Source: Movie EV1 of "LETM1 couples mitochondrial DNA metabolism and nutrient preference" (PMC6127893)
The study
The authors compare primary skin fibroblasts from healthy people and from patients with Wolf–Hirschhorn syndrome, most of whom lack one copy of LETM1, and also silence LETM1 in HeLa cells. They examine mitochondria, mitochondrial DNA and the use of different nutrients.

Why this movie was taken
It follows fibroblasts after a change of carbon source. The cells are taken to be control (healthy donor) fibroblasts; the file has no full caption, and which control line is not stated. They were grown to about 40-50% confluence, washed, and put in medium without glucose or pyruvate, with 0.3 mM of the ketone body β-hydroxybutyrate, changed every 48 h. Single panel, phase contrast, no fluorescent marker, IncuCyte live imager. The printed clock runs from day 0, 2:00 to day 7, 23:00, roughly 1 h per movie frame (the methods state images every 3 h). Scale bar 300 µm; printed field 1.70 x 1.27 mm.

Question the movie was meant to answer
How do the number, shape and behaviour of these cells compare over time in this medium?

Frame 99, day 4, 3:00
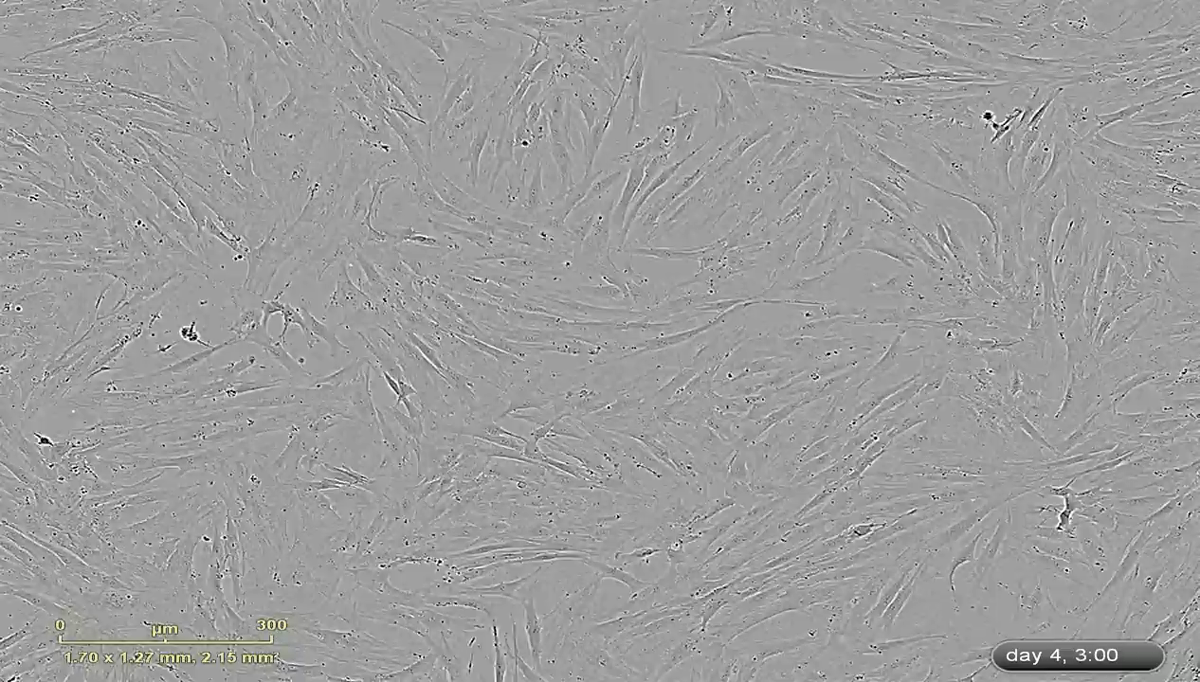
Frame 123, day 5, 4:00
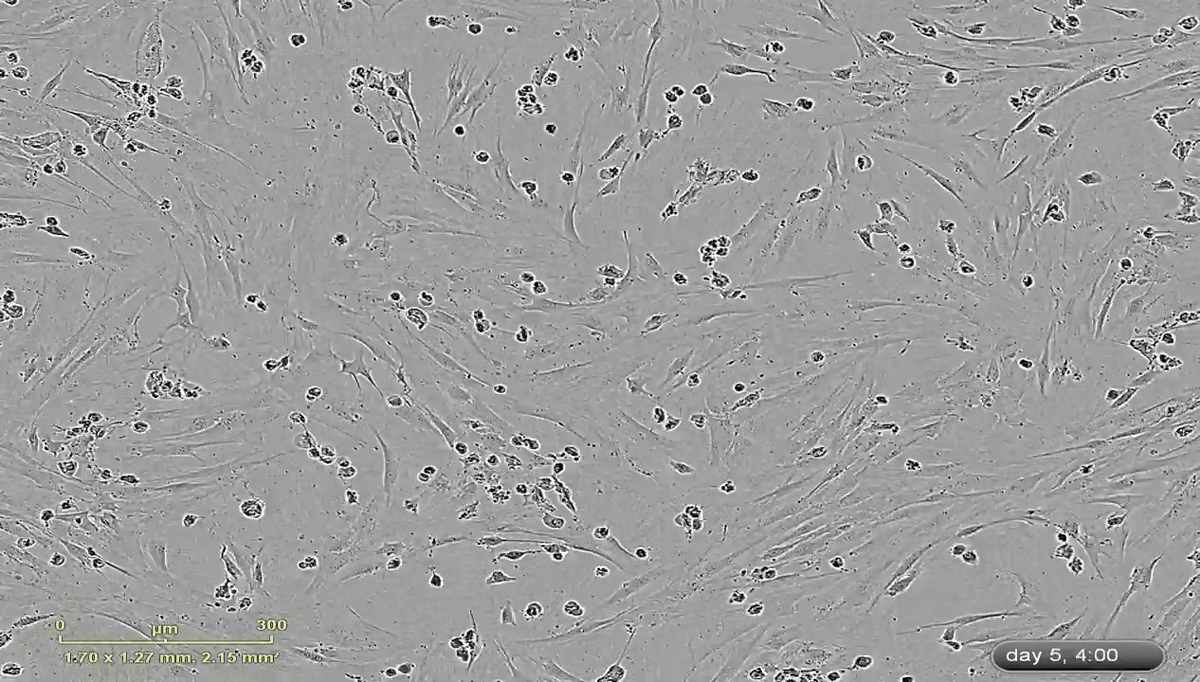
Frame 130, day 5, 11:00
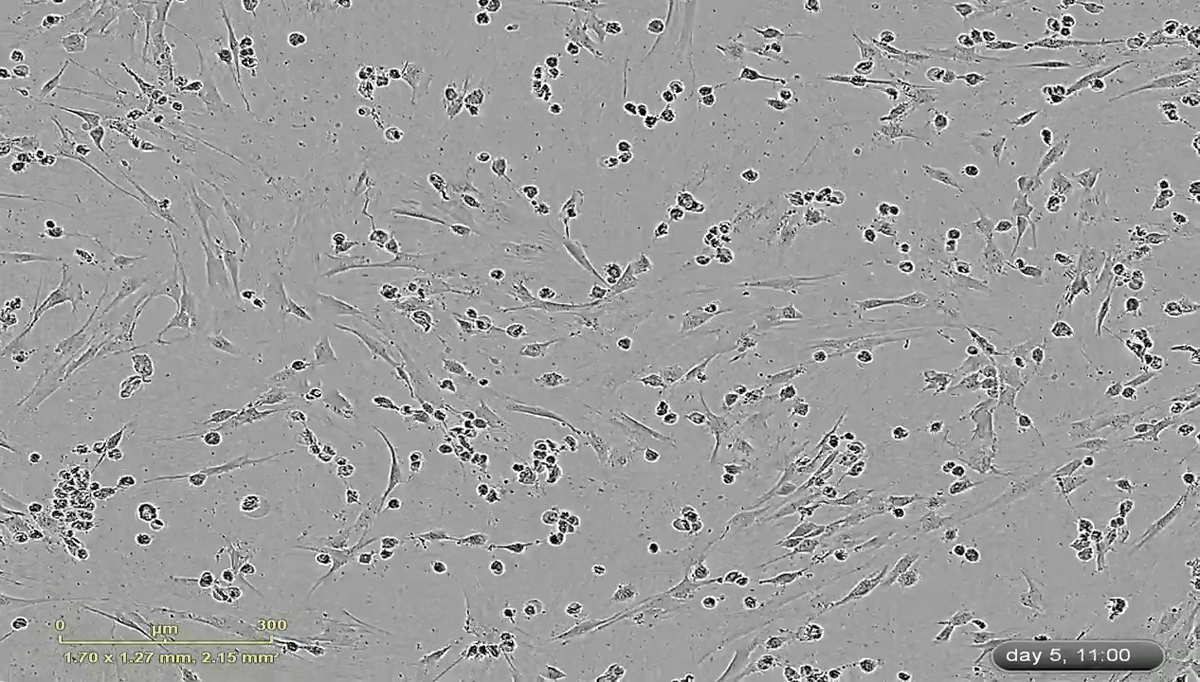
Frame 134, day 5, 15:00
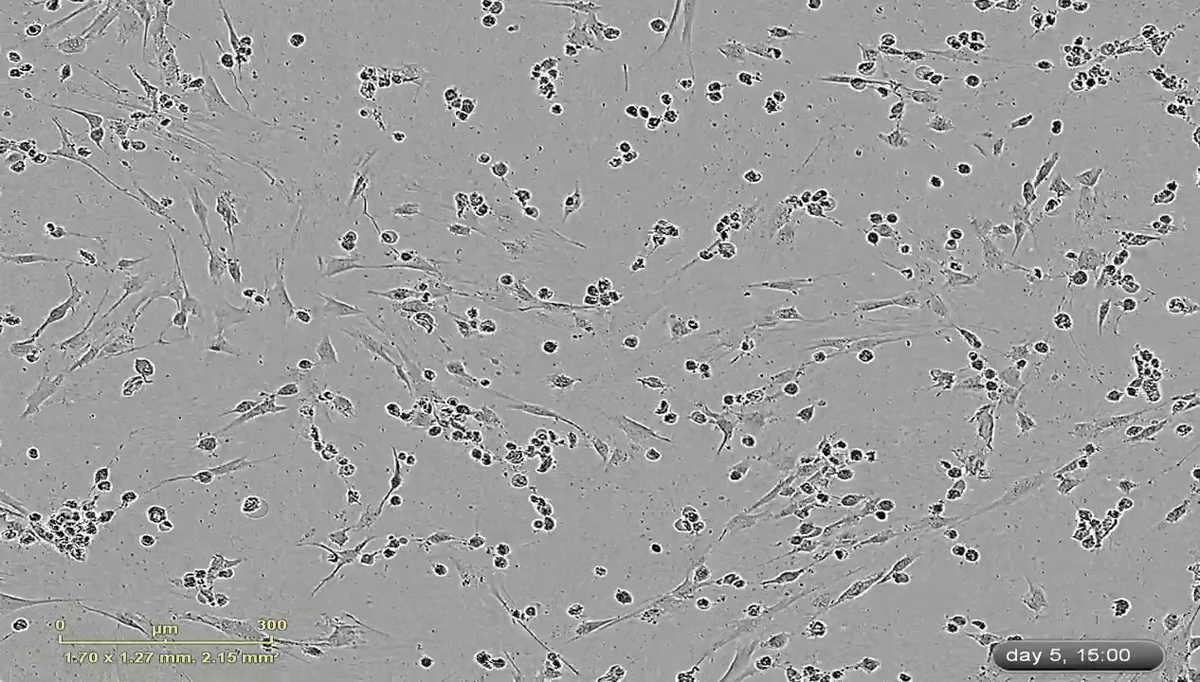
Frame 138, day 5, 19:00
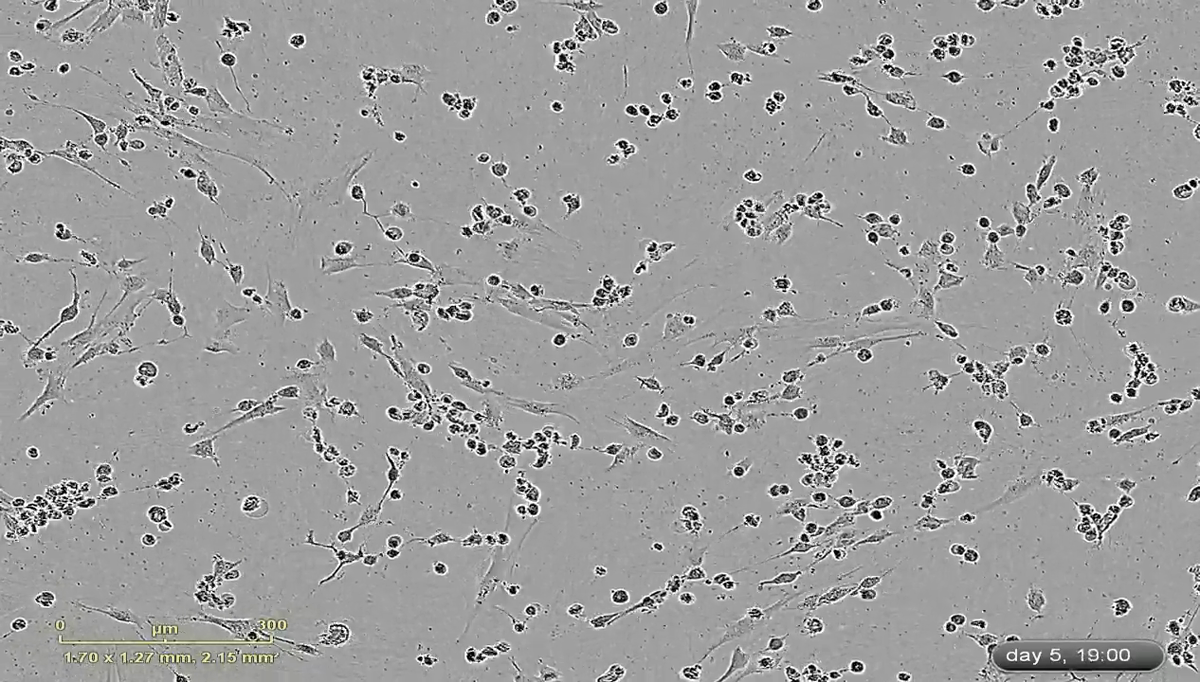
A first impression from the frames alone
A growing sheet switches to mass death a few hours after fuel was probably renewed. Frames: at day 4, 3:00 the fibroblasts are spread, aligned and still rounding briefly as in mitosis. Persistent rounded bodies appear from about day 4, 8:00-10:00 and are widespread by day 5, 4:00. The field jump and missing clock hour just before fit a medium change. The earlier change near 48 h was followed by divisions, and the one near 144 h by no general rescue. Established: β-hydroxybutyrate supplies acetyl-CoA but little net carbon, and respiration also supports aspartate synthesis. Inference: cells may have diluted a stored or recycled resource by dividing, so the change removed conditioned metabolites (secreted pyruvate, lactate, amino acids) on which a dense culture had come to depend. A pulse of stress from the wash is the main rival.

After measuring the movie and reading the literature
Skin-cell death begins at a medium change
In one movie of healthy skin cells, dying begins within about five hours of a plate-handling event that was probably a medium change, and in the one patient-cell movie division almost stops at the same hour for about a day without mass death; the timing is seen, but whether the change caused it is untested.

What cannot be tested comes first. There is one control well and one patient well, both handled at the same hours, and no well in which the day-4 change was moved or omitted. The movies can show timing, not cause.

The timing is clear. C1 fibroblasts divide and fill the field. In frames 13-102 no dark body persists; the first persistent tracks begin at frame 105, about five hours after both plates shifted and both clocks skipped an hour at day 4, 3:00-5:00. A few cells contract sooner. The onset is abrupt but the dying is not: bodies reach 10% of their peak at frame 112, half at 125 and 90% at 140.

The strongest added evidence is S4, the one other movie. Its cells survive, but division drops to 3 events in 22 frames beginning at the same gap. None of 113 other windows is so low; the minimum is 12. Division returns near frame 127.

Several measurements count against a simple trigger. S4 was already slowing and dips again, less deeply, after the frame-146 handling. C1's own division dip is no lower than 2 of 85 earlier windows. An apparent freeze of C1 movement follows a sharpness step in the video, and a similar one occurs later, so I drop it.

The first reader's calendar needs correcting. The 48-h schedule, Fig 8C and Fig 9A, where ketone-only control cells are alive at 48 h and dead by 96 h, fit a switch near day 2 and a first renewal near day 4. The day-2 event followed by divisions was then probably the switch. The legend's 'Day 1' and the dense 'day 0' C2 sheet in Fig EV3B leave this unsettled. Under that protocol, 48 h of starvation and the first renewal always coincide, so the published curves cannot separate them.

I put a trigger by the change at about 58%, elapsed starvation or confluence at 25%. What the change removed or added is unknown. Pyruvate loss alone is unlikely to kill, because cells with 5 mM glucose and no pyruvate were still scored at 96 h.

The paper reports the crisis and the patient cells' survival. Fuel-swap death of fibroblasts is known in galactose without pyruvate (PMC6235972). What remains new is the hour of onset in one control well and a reversible arrest in one patient well: a lead worth a staggered-change experiment, no more.

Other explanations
1. Elapsed starvation or full confluence, with coincidental renewal (25%). For: under the protocol, 48 h of BHB and the first renewal always coincide, so Figs 8C and 9A cannot separate them; the sheet had just filled; death spreads over about 35 h; S4 division was already slowing. Against: S4 stops in the same gap, then recovers about 26 h later without losing density.
2. Handling, thermal or pH shock (10%). For: C1 division dips briefly after f50 (0.8/h, then 3.9/h); S4 is reduced after f146 (14 vs 37). Against: S4 shows no dip after f51 (10 vs 6 events in 4 frames; 21 vs 20 in 10).
3. Fresh medium brings something harmful to starved cells, such as cystine draining NADPH (perhaps 7%, inside the 58%). Known in cancer cells (PMC8351606); no redox readout here.
4. Loss of pyruvate alone: disfavoured for death. Control cells with 5 mM glucose and BHB but no pyruvate were still scored at 96 h, whereas BHB-only cells were dead (Fig 9A).
5. Detection or video artefact (<2% for death, about 3% for the S4 arrest). Sharper frames after f99 should aid detection.
6. Different medium batch or other unrecorded change (about 5%).

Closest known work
PMC6127893 (source, opened): same movies; reports death of controls and survival of patient lines. Not reported in what I read: onset just after handling, and S4's arrest.
Nearest other paper: PMC6235972 (opened, passages). Leigh syndrome fibroblasts die in pyruvate-free galactose medium; dense seeding protects; authors note a medium change might affect growth; pyruvate and aspartate rescue. Same: skin fibroblasts, fuel swap, delayed death. Differs: complex I patients, galactose, controls survive, no death shown to be triggered by renewal.
PMC8351606 (opened): glucose starvation plus cystine uptake drains NADPH. Differs: cancer cells, no renewal.
PMC10376623 (opened, passages): fibroblasts adapted to galactose or fructose with pyruvate and uridine; no death experiment in passages read.
PMC8460646, PMC11508270 (abstracts only): pyruvate needed by Schwann cells at high glucose.
Eight searches found no ketone-fed fibroblast death tied to renewal. Left as new: only the timing in C1 and the reversible arrest in one S4 well.

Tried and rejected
C1 motion step: withdrawn, a similar step follows the f148 refresh. Claim that other handling never affected S4 division: withdrawn, division falls partly after f146. C1 four-frame division dip: kept only as weak (2 of 85). Tint and texture steps as signs of medium exchange: probable video refresh, about 49 frames apart. Legend's Day 1 as clock 24 h: no large handling shift there, poor fit to Fig 8C. Block-matching speed: too quantised. First measuring run returned nothing. EV3B C2 panels as timing evidence: set aside.

